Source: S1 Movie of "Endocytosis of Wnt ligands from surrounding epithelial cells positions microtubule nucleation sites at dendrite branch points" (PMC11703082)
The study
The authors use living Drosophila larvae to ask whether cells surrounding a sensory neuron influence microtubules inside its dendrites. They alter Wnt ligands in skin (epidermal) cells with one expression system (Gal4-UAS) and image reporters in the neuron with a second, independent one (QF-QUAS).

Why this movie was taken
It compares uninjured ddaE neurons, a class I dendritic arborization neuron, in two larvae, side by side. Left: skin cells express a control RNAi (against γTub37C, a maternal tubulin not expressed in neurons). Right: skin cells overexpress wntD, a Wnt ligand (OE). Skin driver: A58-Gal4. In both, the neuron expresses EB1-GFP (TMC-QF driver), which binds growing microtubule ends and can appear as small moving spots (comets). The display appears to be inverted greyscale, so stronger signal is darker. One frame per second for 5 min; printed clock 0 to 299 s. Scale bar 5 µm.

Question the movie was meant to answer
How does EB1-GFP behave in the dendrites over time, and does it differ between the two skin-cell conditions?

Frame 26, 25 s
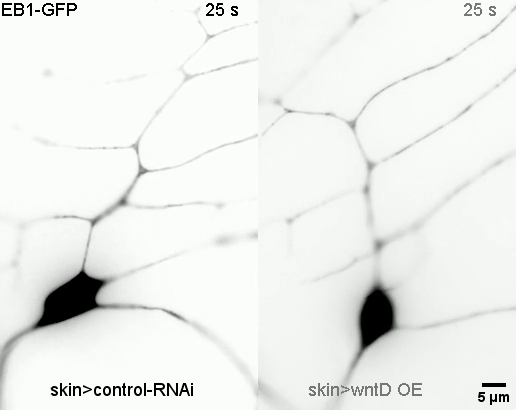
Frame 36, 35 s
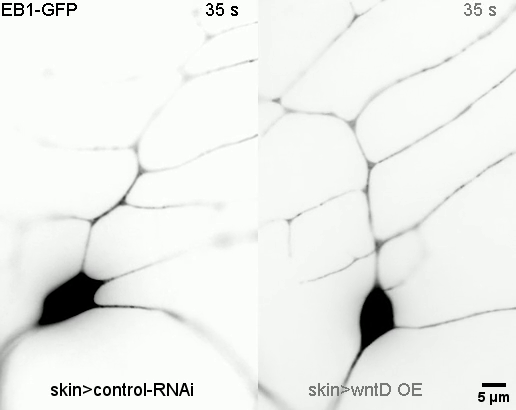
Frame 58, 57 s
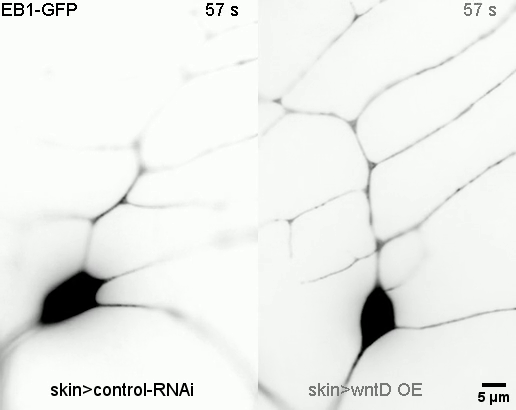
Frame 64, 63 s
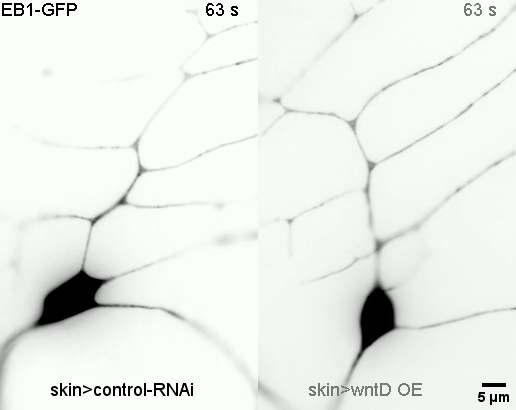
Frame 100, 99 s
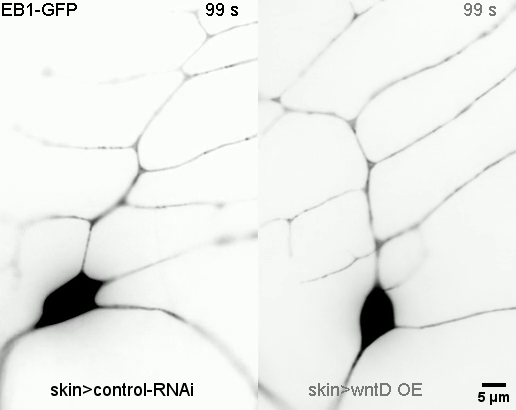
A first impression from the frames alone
Outward-growing microtubules seem to cluster in branches opposite the comb, in both genotypes. Pooling the notes, the clearest outward EB1-GFP comets are not scattered. In the control, ends grow outward on the branch opposite the comb for more than 100 s. In the wntD neuron they do so on the upper shorter branch, on the matching side. The long comb branches carry almost only inward comets. About 10% outward comets is expected overall, but local clustering would mean polarity is set branch by branch, perhaps by branch age, length, or delivery of nucleators. The far trunks also hold a few outward ends, and the sample is one neuron per condition, so this is a pattern to test.

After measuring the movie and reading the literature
Outward microtubule growth concentrated in one side branch
In one of two fly neurons, one short side branch showed about five outward-growing microtubule ends and no inward ones in five minutes, while the matching branches of the second neuron grew mostly inward, so a general rule for that side of the dendrite is not shown.

Two tests that the claim needs cannot be run: repeating it in other neurons, since no other EB1 movie exists, and separating side from branch length, since the opposite branches are also the short ones. A third, whether both neurons show it, came out mostly against it.

In mature ddaE dendrites about a tenth of growing microtubule ends point outward. The first reader proposed that these cluster in branches opposite the comb, in both larvae. I registered both panels, made kymographs and scored 21 processes with a detector that treats both directions alike, then joined track fragments so that one comet counts once.

In the control neuron, the branch at the first branch point has 5 outward and 0 inward comets (4/0 at a tighter threshold). Some may be pieces of one comet across focus losses, so 3-5 is a fair range; ends are seen advancing in straightened frames. The comb across both neurons has 4 outward and 45 inward. Injected comets were recovered at 67-100% in both directions on the 11 branches tested, so the comb's inward bias is not blindness to outward ends.

The matching branch in the wntD neuron is mixed: 1 outward, 4 inward. All wntD opposite branches together give 1 and 8, against 1 and 33 on the comb (p = 0.38). The pooled excess (8/11 versus 4/45, p = 0.002) falls to p = 0.18 without the one control branch, and both trunks hold outward ends too. A direction score that ignores tracking does favour a side difference (branch permutation p = 0.02; 0.036 in wntD), but it weakens wherever comets are few or blurred, and four of five wntD opposite branches still score inward. The detector's false calls are direction-symmetric but not rare.

So what is seen is one outward-only branch in 1 of 2 neurons. Its cause is untested. One end leaves the branch point while another heads to the soma, which would fit branch-point nucleation, but nucleators are not imaged and other comets appear further out.

The source paper counts EB1 only in the trunk (Figs 3, 8 and S1). Its Fig 8F cartoon draws a short outward arrow in a side branch, without a measurement. The nearest known result is that class IV comets turn more outward as branches shorten (PMC11128279). What is left is a class I example, worth a test with many neurons and matched branch lengths.

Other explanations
1. A polarity rule for the side opposite the comb, about 10%. For: pooled 8/11 vs 4/45 (p = 0.002); direction-asymmetry permutation p = 0.02-0.04, including wntD alone and without opp1. Against: wntD counts 1/8 vs 1/33 (p = 0.38); four of five wntD opposite branches score inward; branch-fraction test p = 0.31 without opp1/opp1b; outward ends in trunks too. The asymmetry score is confounded by comet number and focus.

2. Branch-point nucleation sending ends into opp1, about 20% as the main cause. For: an end leaves the branch point at about 176-220 s while another runs towards the soma from there at about 200 s; the paper's Fig 8F cartoon draws a short outward arrow at the base of a side branch. Against: other opp1 comets are first seen part-way along, and the wntD opp2 comet about 9 um from its base. Nucleators are not imaged here.

3. Focus or detection artefact, about 5% as the full account of opp1. For: focus jumps make false slopes; shuffled opp1 gives about 3 false calls per direction. Against: false calls are direction-symmetric, opp1 calls are all outward and stay 4/0 at a tighter threshold, and ends are seen advancing in strips. opp1 was, however, picked as the most extreme of 17 side branches.

4. Skin wntD as cause: untested with one larva per condition, and the outward branch is in the control.

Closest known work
Nearest: PMC11128279 (opened). Class IV neurons: comets become more anterograde as branch length falls; 98.6% retrograde in primaries, 73.8% in distal secondary and tertiary. Same: polarity differs between branches. Different: class IV, ordered by length and order, not side; its class I section covers morphology. Left as new: one class I ddaE side branch that is outward-only over 5 min beside an inward comb.
PMC8496546 (opened): class IV terminals 20-40% anterograde, class I 10-20%; no side split in passages read.
PMC3570434 (opened): young da dendrites are mixed, some individual dendrites running mainly one way; over 90% minus-end-out from 2 days into larval life. Different: earlier stages.
PMC7067398 (opened): about 10% plus-end-out, ddaE main trunk only.
PMC7394546 (opened): 88.9% retrograde in class I proximal primary dendrites; kinesin-2 keeps growing ends out of dendrites; no side-branch comparison found.
PMC13483974 (opened, summary only): ddaE posterior branch bias, no microtubule data available.
Ori-McKenney 2012 was not read (a guessed id, a check, was unavailable).

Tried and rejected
The unmerged counts of a check (opposite 11/13, comb 2/53; wntD opp2 1/6) overstated numbers because one comet was split into several tracks; replaced by merged counts. Merging is approximate: in opp1 it joins tracks across focus gaps. My earlier comb total left out comb0, now included. The loose first pass gave weak calls in blurred processes. Control opp2 is mostly fixed stripes. The control opp4 path (clock overprint) and wntD loop path (mis-traced) were dropped. A slow back-and-forth spot in wntD opp1 (about 110-250 s) was not called. The frame-shuffle null is imperfect because it also scrambles focus blocks. Matching length (first 15 um, unmerged) gave p = 0.28 without opp1. One script failed on syntax.

